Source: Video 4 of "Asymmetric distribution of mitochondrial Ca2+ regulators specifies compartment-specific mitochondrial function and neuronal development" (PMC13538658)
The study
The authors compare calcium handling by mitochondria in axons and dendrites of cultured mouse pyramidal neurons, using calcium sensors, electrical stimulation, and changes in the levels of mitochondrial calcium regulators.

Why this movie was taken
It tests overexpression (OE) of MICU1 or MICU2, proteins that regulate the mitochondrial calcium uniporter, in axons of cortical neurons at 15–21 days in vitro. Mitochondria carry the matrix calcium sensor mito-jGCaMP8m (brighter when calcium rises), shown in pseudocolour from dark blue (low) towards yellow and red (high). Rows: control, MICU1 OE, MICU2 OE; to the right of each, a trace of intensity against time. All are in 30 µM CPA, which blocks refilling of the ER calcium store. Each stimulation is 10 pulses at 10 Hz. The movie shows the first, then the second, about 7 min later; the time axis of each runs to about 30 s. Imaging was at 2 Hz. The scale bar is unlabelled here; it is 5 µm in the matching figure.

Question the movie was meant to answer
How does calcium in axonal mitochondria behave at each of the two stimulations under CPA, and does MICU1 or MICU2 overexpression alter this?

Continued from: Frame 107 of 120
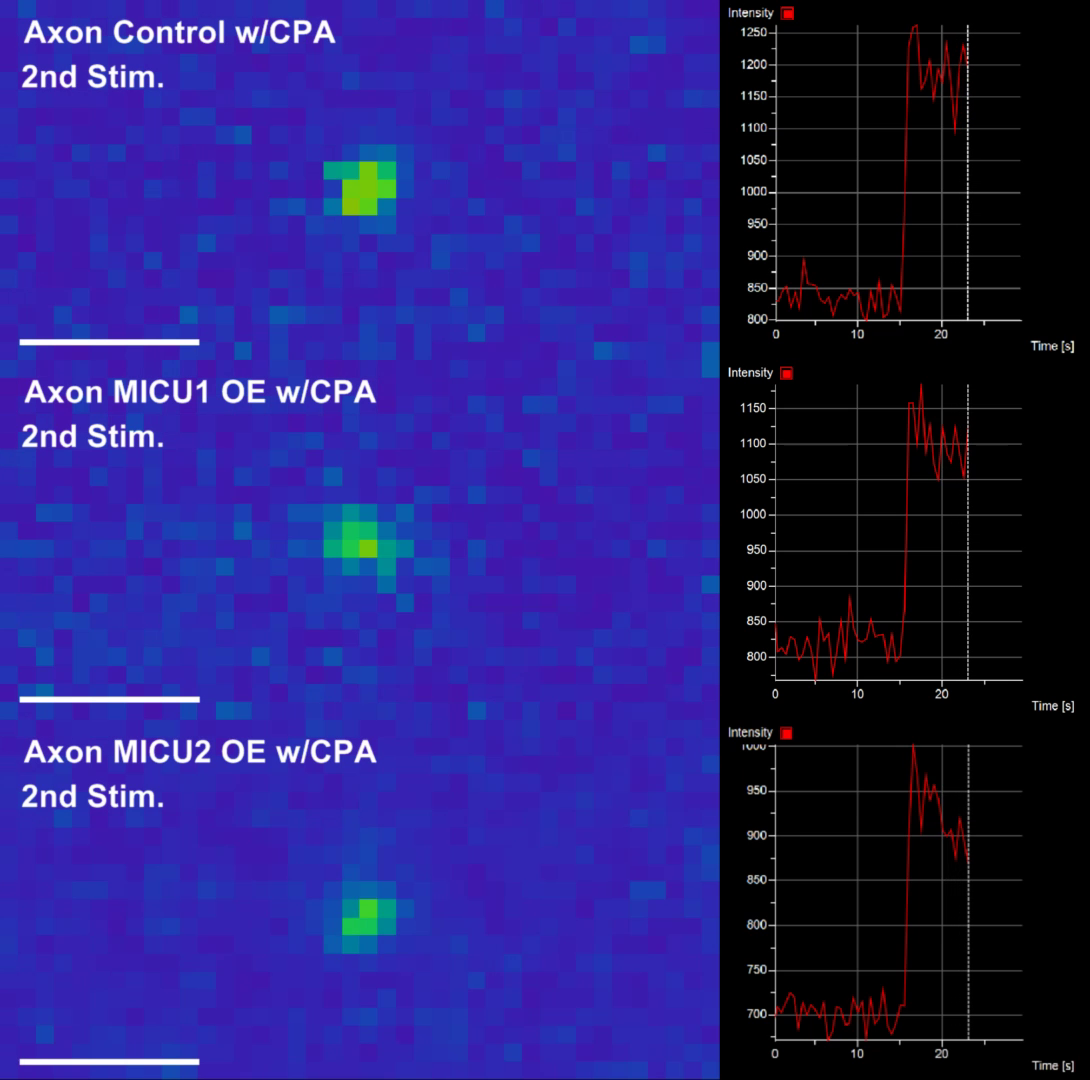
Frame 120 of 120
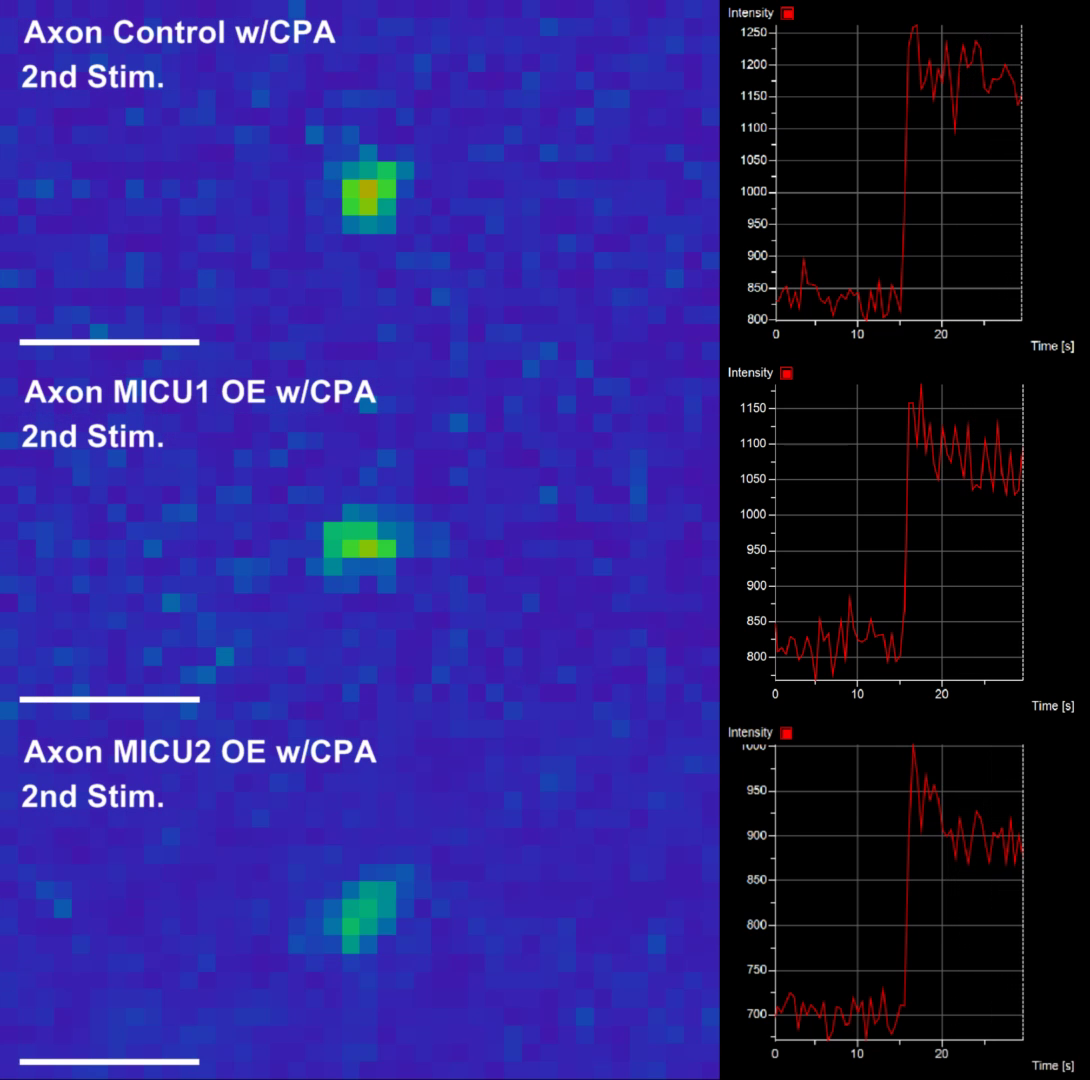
The three axonal mitochondria end the second recording still loaded, about 13 s after the train should have finished. MICU2's early emptying has stalled again: its matrix signal fluctuates around 895, the same level as at the end of the first recording. Control holds near 1,180, while MICU1 drifts down slightly to about 1,060.

They keep roughly 80% of their gains in control and about two-thirds with MICU1 and MICU2. The two MICU mitochondria now end alike, whereas after the first train MICU1 had kept about three-quarters and MICU2 only a little over half; the reliable difference is therefore that control empties least.

The fast-then-slow decay suggests that efflux soon becomes slow or nearly balanced by residual influx, perhaps with phosphate buffering releasing calcium as free calcium falls. With SERCA blocked, both trains load the matrix similarly in every row, so neither overexpression visibly abolishes uptake or its repeatability. Smaller MICU effects would need many mitochondria and normalised traces. Full clearance of this second load is not recorded.

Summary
Action potentials probably open voltage-gated channels in these axons, and mitochondria take up some of the entering calcium through the uniporter, which MICU1 and MICU2 gate in other cells. CPA blocks SERCA, so the ER cannot refill. One probable mitochondrion per condition held low, steady matrix calcium for 15 s. The first train, marked from 15.5 s, raised mito-jGCaMP8m from about 840 to 1,305 in control, 835 to 1,210 with MICU1 and 715 to 1,040 with MICU2, peaking at 16–17 s. Clearance was much slower: toward 29.5 s the matrices still read near 1,200, 1,110 and 900. About 7 min later all had returned near baseline, so efflux, probably through NCLX, had outpaced influx. The second train, with the same timing, raised them to about 1,260, 1,185 and 1,000 by 16.5–17.5 s, and all three ended the recording still loaded. Repeatable uptake fits calcium entering mainly across the plasma membrane.

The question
Partly answered. Under CPA, axonal mitochondria fill within about 1–2 s at both trains, hold much of the load for at least 13 s and reset before the next train (frames 33, 60, 61–91, 93, 97, 120). Second peak gains are about 90–97% of the first, near the noise; averaged over 16.5–18 s, MICU2's is nearer 85%. Neither overexpression abolishes uptake or its repeatability. Because control barely weakens, there is little room to see a MICU protein rescue a response. The study's matching dendrite movie (Supplementary Video 5) differs: under CPA its control dendrite fails at the second train, while the MICU1 and MICU2 dendrites still respond. Smaller axonal effects remain open: there is one mitochondrion per condition, overexpression is not shown and raw intensities are not comparable between rows.

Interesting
1. Control matrix calcium stays at nearly 80% of its peak gain for 13 s. Axons recorded without CPA in Supplementary Videos 1 and 2 keep only about 45–60% by then, and the axon in Video 1 clears within about 1–2 min. CPA may therefore prolong the load, perhaps because cytosolic calcium falls more slowly without SERCA. Confidence is moderate: these are single mitochondria with different peaks, and the control here appears to be the CPA axon of Video 2. Record the same axon before and after CPA with cytosolic and matrix sensors, and a lower-affinity sensor to test saturation.

2. The MICU2 mitochondrion loses more of its gain than control after both trains, about 40% and then a third within roughly 7 s. It clearly outpaces MICU1 only after the first; after the second they end alike. Firmer uniporter closure could cut residual influx, or this axon may clear calcium faster. Attribution to MICU2 is weak. Fit decays from many mitochondria, with and without NCLX inhibition.

3. MICU2's rise begins about one frame after control's at both trains, perhaps reflecting a higher uniporter threshold. The MICU2 dendrite in Video 5 also fills slowly, but axons without MICU overexpression in Videos 2 and 6 can lag as much, so confidence is low. Image faster with cytosolic and matrix sensors together and vary pulse number.

